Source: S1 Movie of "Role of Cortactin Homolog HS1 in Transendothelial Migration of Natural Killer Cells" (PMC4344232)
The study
The authors place human natural killer cells (NK-92 line) on cultured monolayers of human dermal microvascular endothelial cells (HDMVECs). They use RNAi, filter assays, live imaging and fixed staining to test what the actin regulator HS1 and its partner Vav1 do in NK cells as these interact with and cross endothelium.

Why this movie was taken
It is an example of the live imaging used to follow NK cells on the endothelium. The HDMVEC monolayer, on fibronectin-coated glass, was treated with TNFα overnight and washed with medium containing the chemoattractant SDF-1α; NK cells were then added and incubated for 1 h before imaging. The caption does not say whether these NK cells are control or siRNA-treated. Single panel, label-free DIC (greyscale, no fluorescent marker), confocal microscope, 40X objective. Three focal planes 1 μm apart, covering the endothelial surface and the NK cells, were taken every 1 min for 1 h; the printed clock runs from 0 to 60 min. No scale bar is given.

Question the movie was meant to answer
How do NK cells behave over an hour in contact with an endothelial monolayer?

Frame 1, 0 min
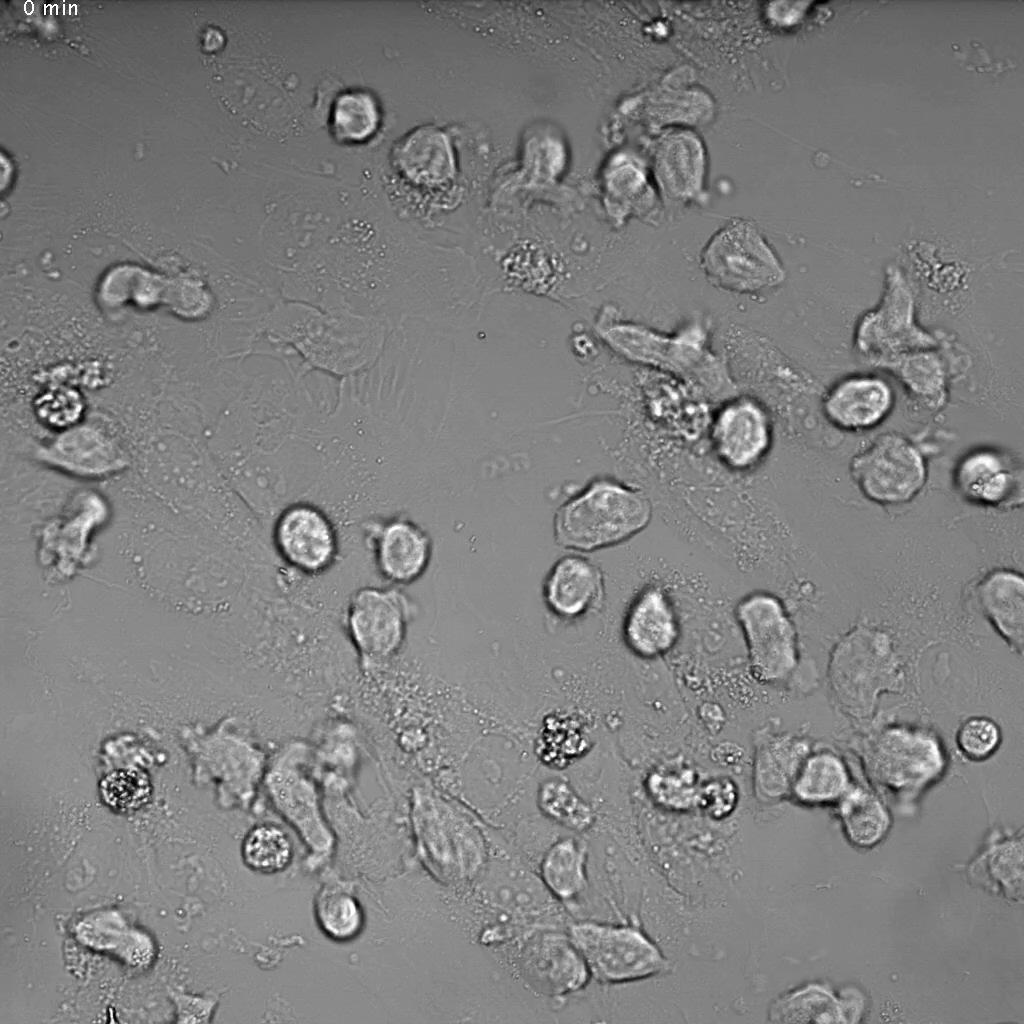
Human NK cells have had an hour to settle on a TNFα-activated endothelial monolayer, and they are already at different stages of engaging it. From other work, TNFα makes endothelium display ICAM-1 and VCAM-1, while SDF-1α signals through CXCR4 to activate the leukocyte integrins that bind them. Vav1 then activates Rac-family GTPases, Arp2/3 builds branched actin, and HS1 stabilises it, supporting the protrusions with which a leukocyte spreads, crawls and probes for a way through. The movie asks how cells use this machinery over an hour, though it shows neither the proteins nor whether HS1 was depleted.

The endothelial cells are so thin that they appear mainly as granule-rich cytoplasm and faint fibres, with most junctions unresolved. Some NK cells remain compact and strongly refractile, so they probably stand tall on limited contacts. Others are elongated or drawn to a point, suggesting front–rear polarity. In other work, T cells crawling on top of endothelium carry a dark DIC outline, and those beneath it flatten (PMC5810271). One NK cell in the upper-middle monolayer is a rimless granular plate flanked by parallel folds, so it may already lie beneath pleated endothelium; a cell in the lower centre has a dark edge on one side only, as if partway under. Extreme flattening on top could look similar. Coarsely granular, clustered bodies are probably dying cells, of uncertain type.

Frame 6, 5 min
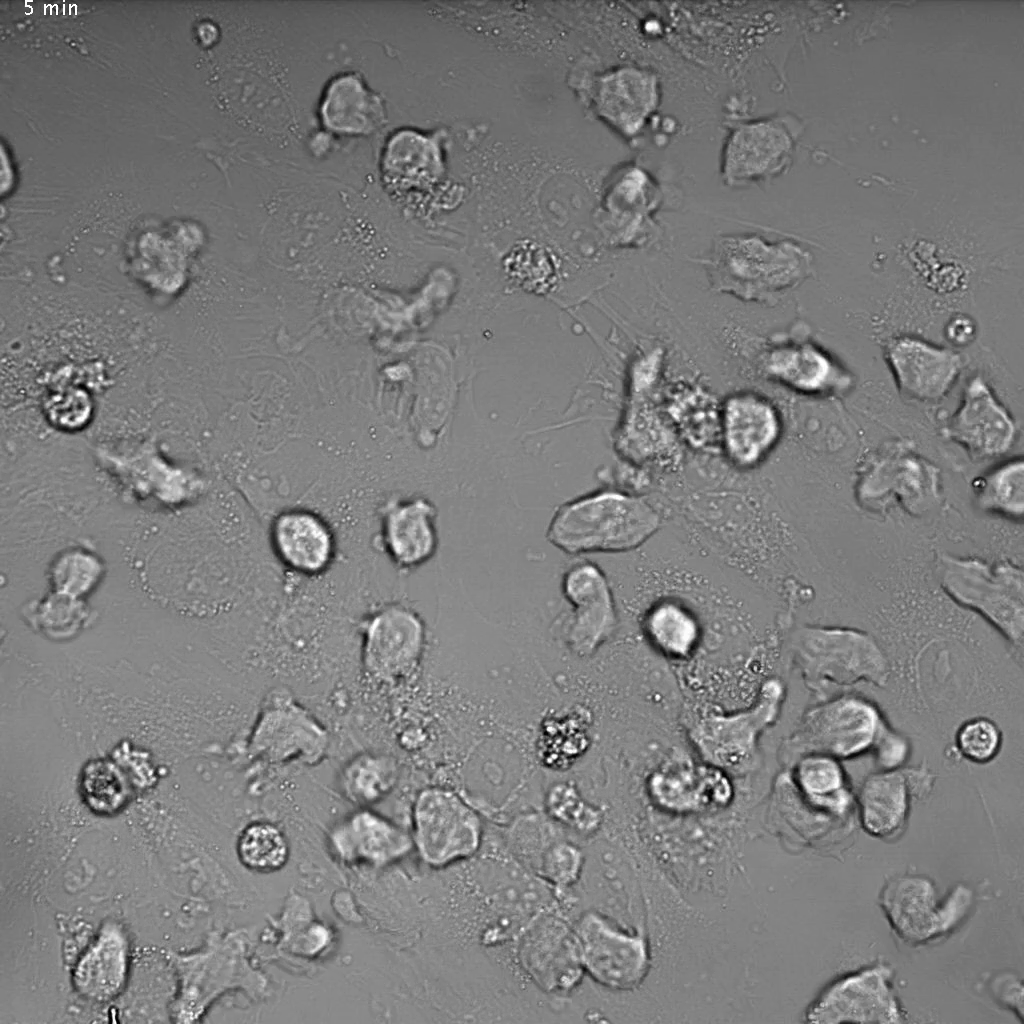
The NK cells are crawling over the endothelium within minutes, so their earlier elongation reflected real front–rear polarity in many cells. One in the upper monolayer travels about three compact-cell diameters, with a broad, thin front ahead of a narrow, raised tail. Another, beside the lower-right cluster, drags a similar knobbed uropod. Branched actin probably pushes the front while myosin contraction retracts the rear. Endothelial nuclei and the granular, probably dying bodies stay nearly in place, so flow or drift is not carrying the cells.

At least one NK cell also seems to start crossing. In the lower centre, a compact cell next to a granular body loses its dark rim from 3 min, and by 5 min a faint, granular plate spreads from it while a raised knob remains beside a fine, puckered endothelial border. The body is probably feeding through a narrow gap, with its last part still above.

The ridged cell in the upper-middle monolayer shifts beneath its parallel folds. Bright knobs rise at its edge by 2–3 min, are gone at 4 min and return at 5 min, as if it repeatedly pushes back up through the endothelium, though very thin spreading on top is not excluded.

Compact shape is otherwise reversible: one refractile cell flattens within a minute and keeps reshaping. The teardrop cell rounds up instead of migrating, so a pointed outline did not predict crawling.

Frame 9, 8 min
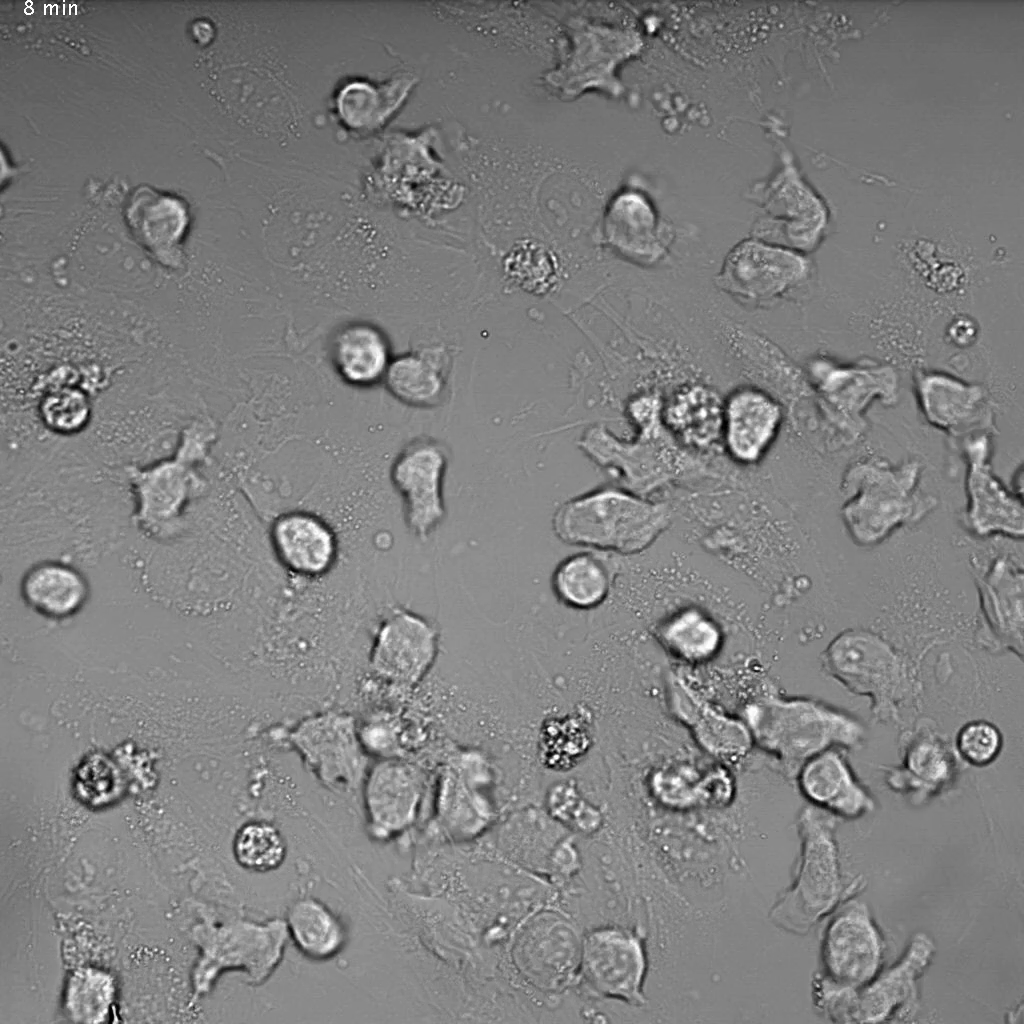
NK cells seem to pass the endothelium in both directions in this interval. In the upper-middle monolayer, the knob on the faint, ridged cell grows into a compact, dark-rimmed body between 6 and 8 min while the plate and its folds shrink away. A cell coming back up from beneath pleated endothelium would do this; retraction of a very thin sheet on top fits the folds less well. In the lower centre, the opposite continues: the rimless plate enlarges and its raised knob shrinks, while the neighbouring oval cell loses its remaining dark edge and becomes flat. A third thin, ridged cell slides below the lower-left group, probably also beneath endothelium.

Above the monolayer, NK cells switch between crawling and rounding within minutes. The upper-middle crawler, which had travelled furthest, pulls in its front and raised tail to become a refractile sphere, and a two-lobed cell near the left edge and a bent cell in the centre also round up. Such speed suggests existing machinery shifting balance: probably actomyosin cortical contraction winning over Arp2/3-driven protrusion as integrin contacts weaken. The refractile cell beside the upper-right group does the reverse, rounding further and then spreading into a lobed sheet.

In the lower-right group, a cell loses its knobbed uropod and becomes elongated, suggesting repolarisation, while long-rounded cells barely move.

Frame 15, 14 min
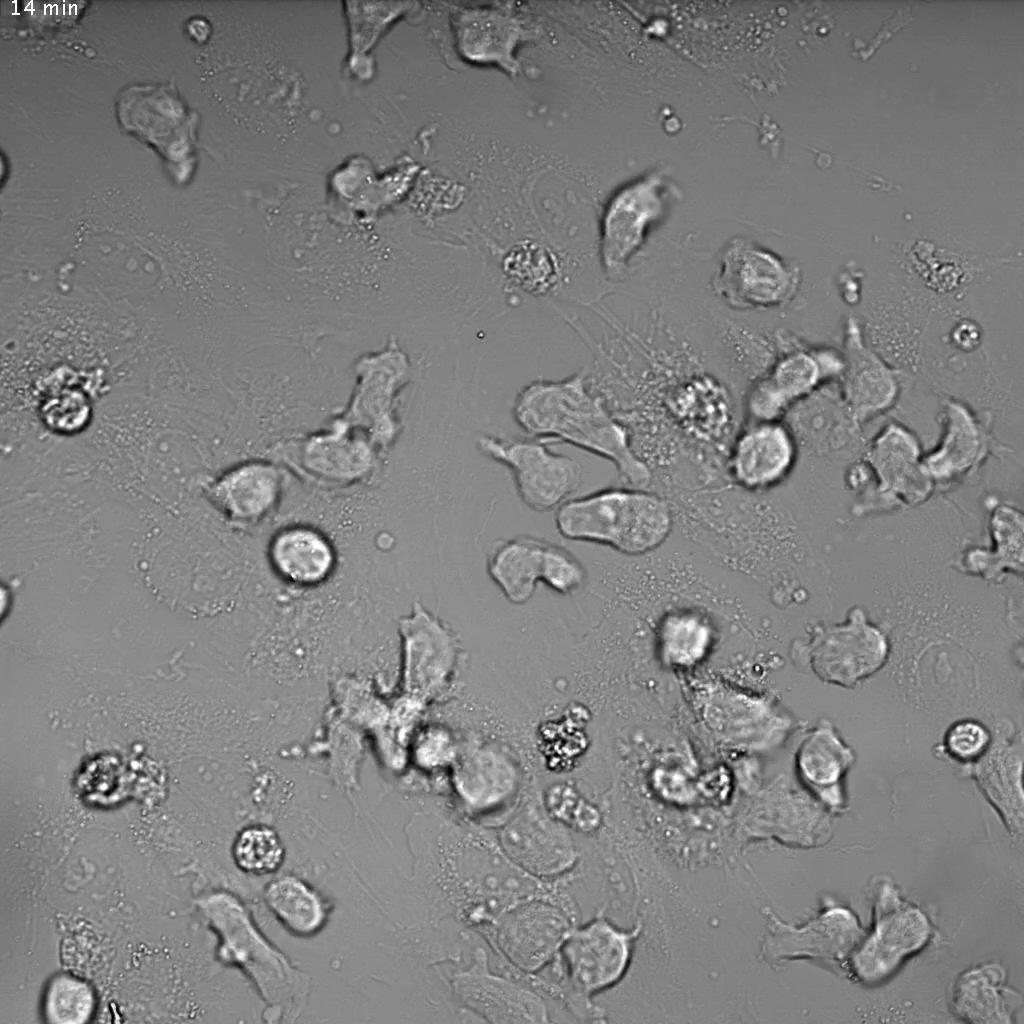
One NK cell probably completes a crossing. In the lower centre, the raised knob disappears into the plate by 11 min, leaving a smooth, flat, granular oval bounded by a thin line and lying quietly beside the endothelial border; the neighbouring oval has the same look. Passage has taken about eight minutes since its rim first faded. Below the lower-left group, the thin, ridged cell advances about two compact-cell diameters between 6 and 13 min, slower than the first surface crawler, before its outline sharpens near the field edge. In other work, T cells beneath endothelium are likewise flatter and slower because they are confined (PMC5810271).

On top, rounding is a pause rather than an end state. The compact cell below the broad oval one in the centre flattens within a minute, throws out a thin veil, pulls partly round again, then elongates and bends, as if competing fronts reshape its polarity. The first crawler stays refractile for about three minutes before elongating near an arriving NK cell. The compact cell that had emerged beside it spreads and travels about two cell diameters toward the centre, its tail trailing, so it has regained full motility.

The tailed upper-right cell becomes extremely thin while crawling, then regains contrast with a long tail behind it; it may have dipped briefly beneath endothelium or spread on top. The broad oval cell stays spread almost in place.

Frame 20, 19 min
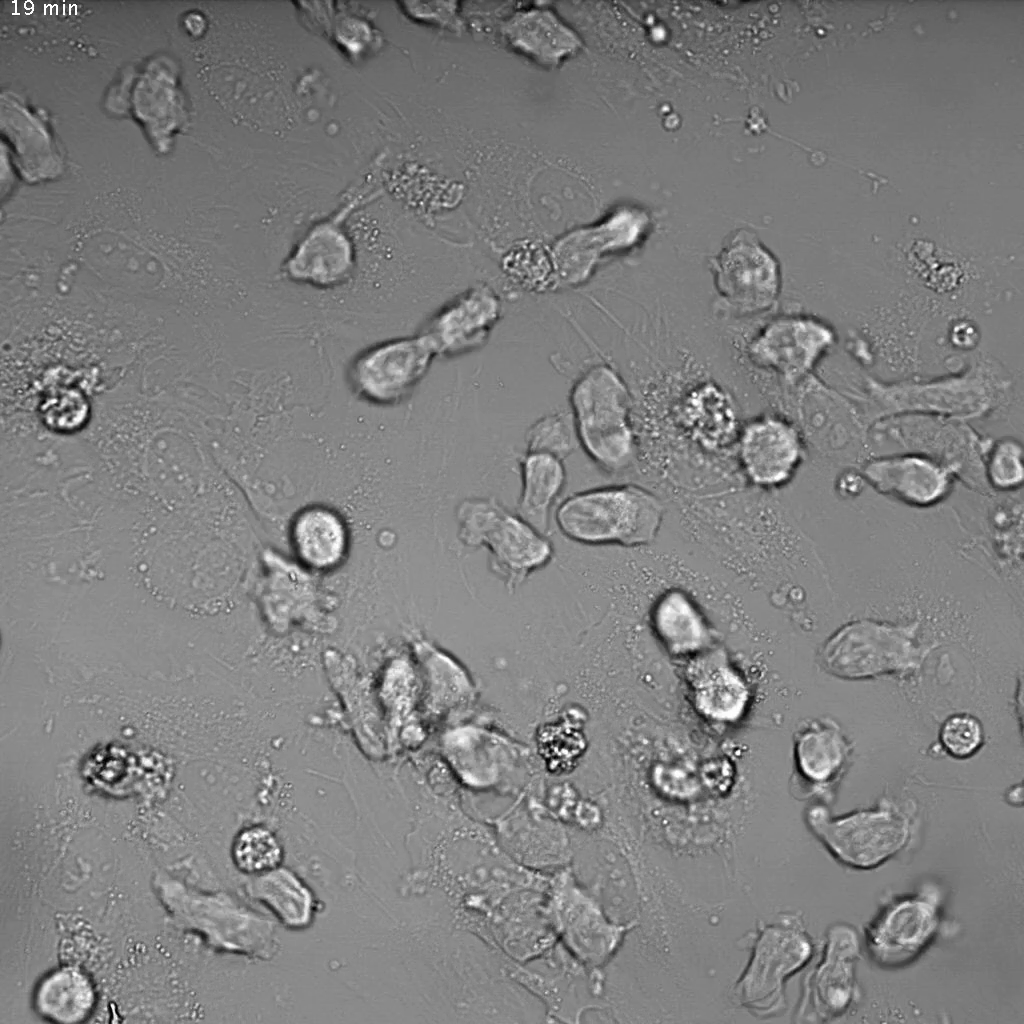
Release of the rear looks slow for some NK cells: the body advances while a point of attachment holds on. One cell beside an upper granular, probably dying body moves away over five minutes, but its tail still reaches that body as a long, thin strand. Probably integrin contacts, or direct adhesion to the granular body, outlast contraction at the rear. Another slides past the long-rounded cell on the left and flattens into a ragged sheet; the fine line behind it was there before it came, so it is probably not its tail.

Two left-central NK cells travel about two compact-cell diameters without separating and finish end to end. Coordinated guidance is possible, but so is simple adhesion. In the upper monolayer, an elongated cell rounds within a minute, pauses for about three, then extends abruptly toward another granular body.

In the lower centre, the two flat, rimless ovals stay put, and a dark-rimmed NK neighbour spreads over the edge of one at 18–19 min without displacing it. This is what cells lying under the endothelium should do.

At the right, a teardrop cell stretches into a low-contrast sheet. It may be partly under endothelium, but no entry site is resolved, so flattening on top remains plausible.

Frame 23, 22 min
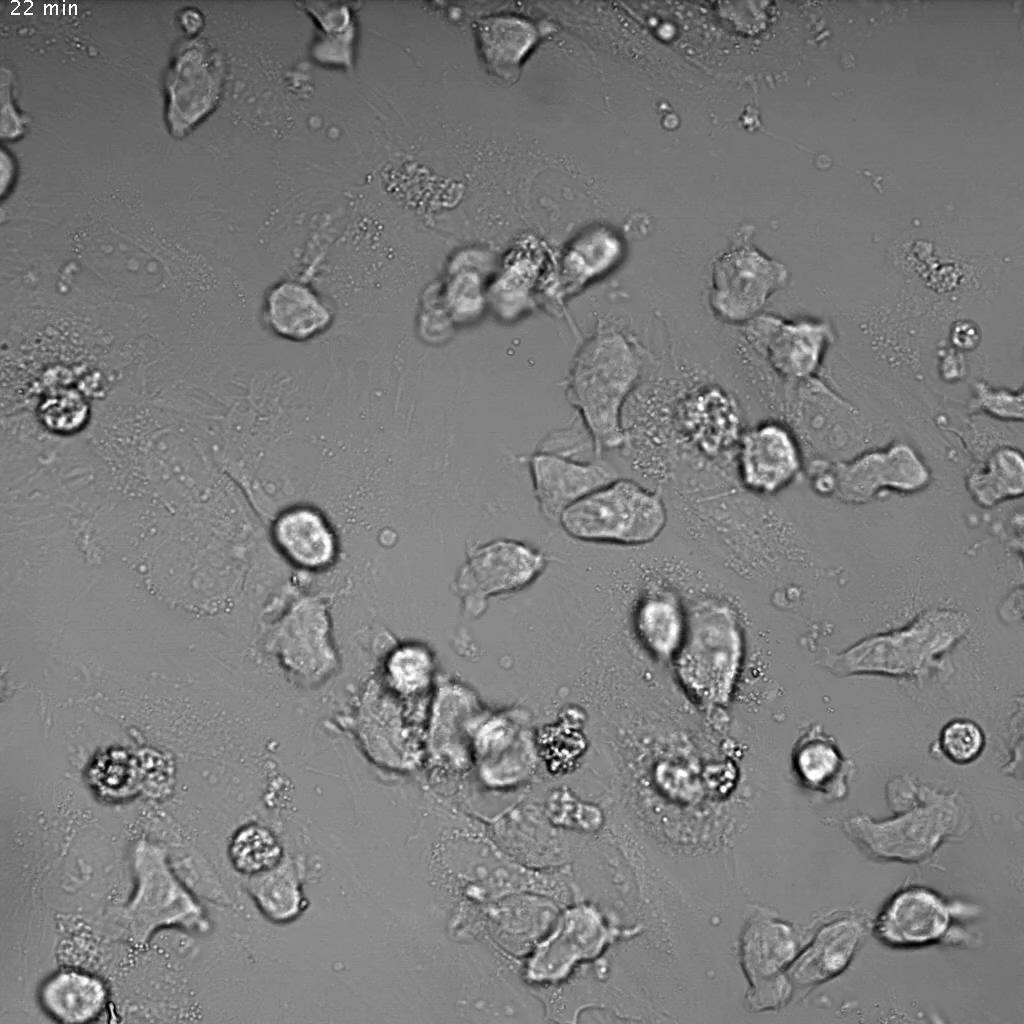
Several NK cells gather around the granular, probably dying body in the upper-middle monolayer. The end-to-end pair climbs toward it and crowds against one side, while the elongated cell opposite shortens and rounds. Debris-derived cues or chance adhesion could explain this; nothing shows killing or uptake.

The tailed cell to the left reshapes raggedly for two minutes, then moves off about one diameter, leaving only a short tail and a faint granular trail. This supports slow rear release: contraction probably builds until the last contacts yield.

In the centre, an oval cell polarises within a minute, gathering a bright knob at its lower rear before spreading a thin front upward, whereas the oval neighbour below it barely moves. The smaller cell between them rounds, then flattens against that neighbour; the faint veil behind it is probably lagging membrane, though partial insertion is possible.

Of the refractile lower-central pair, one flattens broadly while its partner stays rounded, so contact does not synchronise their adhesion.

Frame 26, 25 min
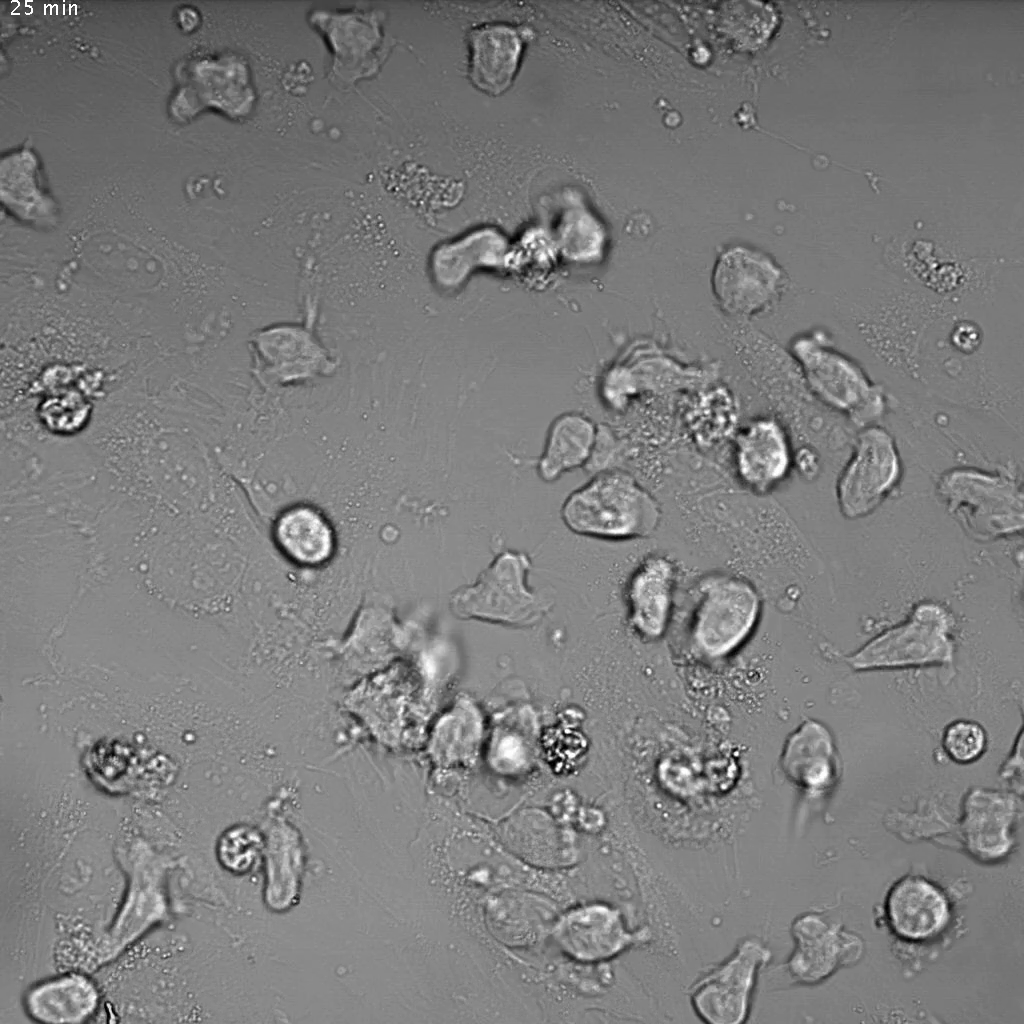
The NK cells are turning as well as stopping and starting. The thin cell in the upper centre, which had been spreading upward, narrows, then extends sideways until its sheet reaches the nearby granular, probably dying body, leaving its bright knob at the opposite end. The new front probably arose by local actin assembly, though attraction to the debris is only a guess. Below it, the smaller cell leaves its broad oval neighbour and its body advances toward the thin veil, so I was probably wrong to call that veil lagging membrane: it looks more like a leading front.

The lower-central pair shows how brief contact can be: the rounded partner flattens and narrows at its waist, its neighbour throws out a veil and withdraws it within a minute, then they separate. Elsewhere adhesion gathers cells: a ragged sheet moves into the lower-left cluster as one member appears to rise out of focus, suggesting it is piling up rather than crossing. NK cells still flank the upper-middle granular body.

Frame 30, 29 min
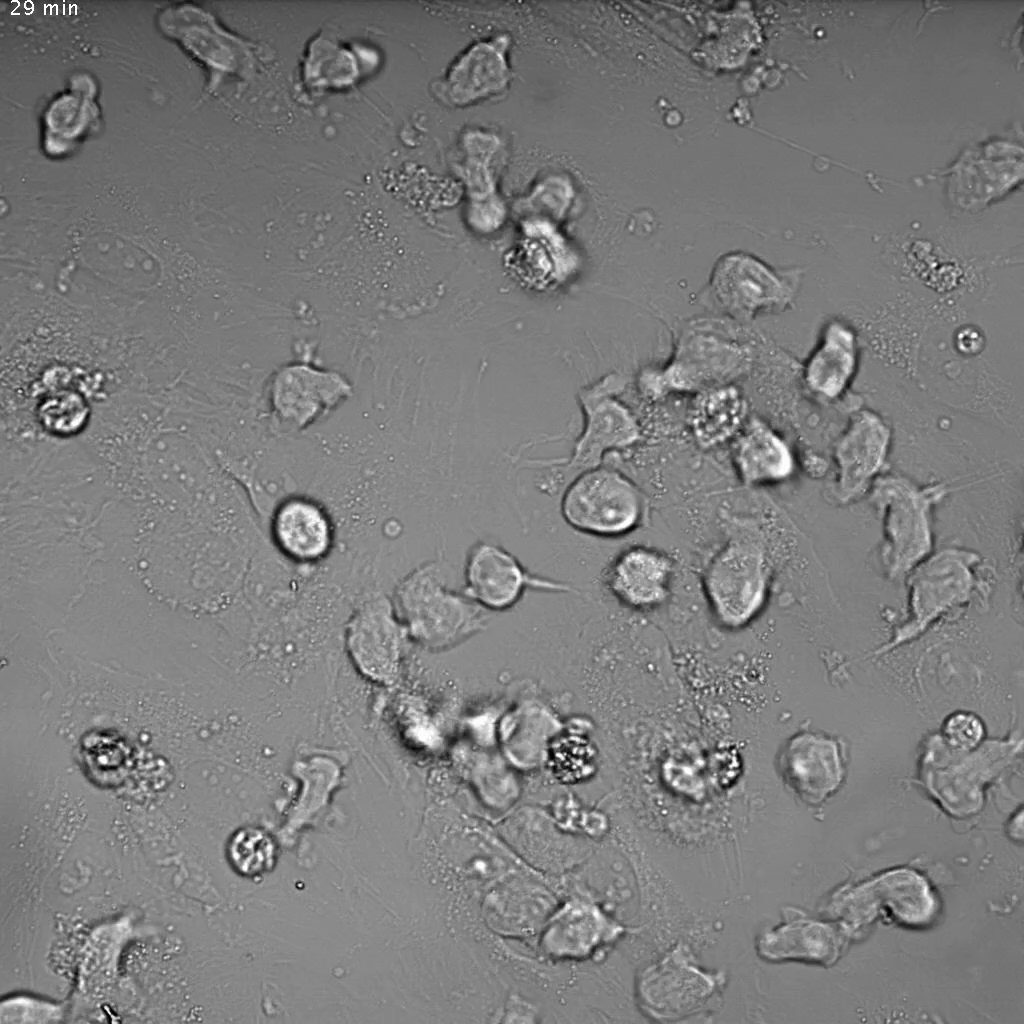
The NK cells keep their contacts with debris and with each other reversible. One of the two beside the upper-middle granular body rounds, climbs past it and detaches as a waisted, two-lobed cell; its partner stays. The waist could mean squeezing through a narrow gap, but reshaping on top fits equally well. The lower-left cluster also loosens as flattened cells spread out of it, while out-of-focus bodies persist, still favouring piling up.

In the centre, the smaller cell's body moves into its former veil within a minute, confirming that as the front; its rear fibres remain anchored behind the stretched sheet. The triangular cell below collapses into a compact body in two minutes, then bears a straight spike. The spike lies along a faint line visible earlier, so it may be a retraction fibre rather than new protrusion.

At lower right, a rounded cell polarises and bends to meet its neighbour, so prolonged rounding need not mean lost motility. The long-rounded refractile cell on the left, the central oval cell and the two flat ovals in the lower centre hardly move.

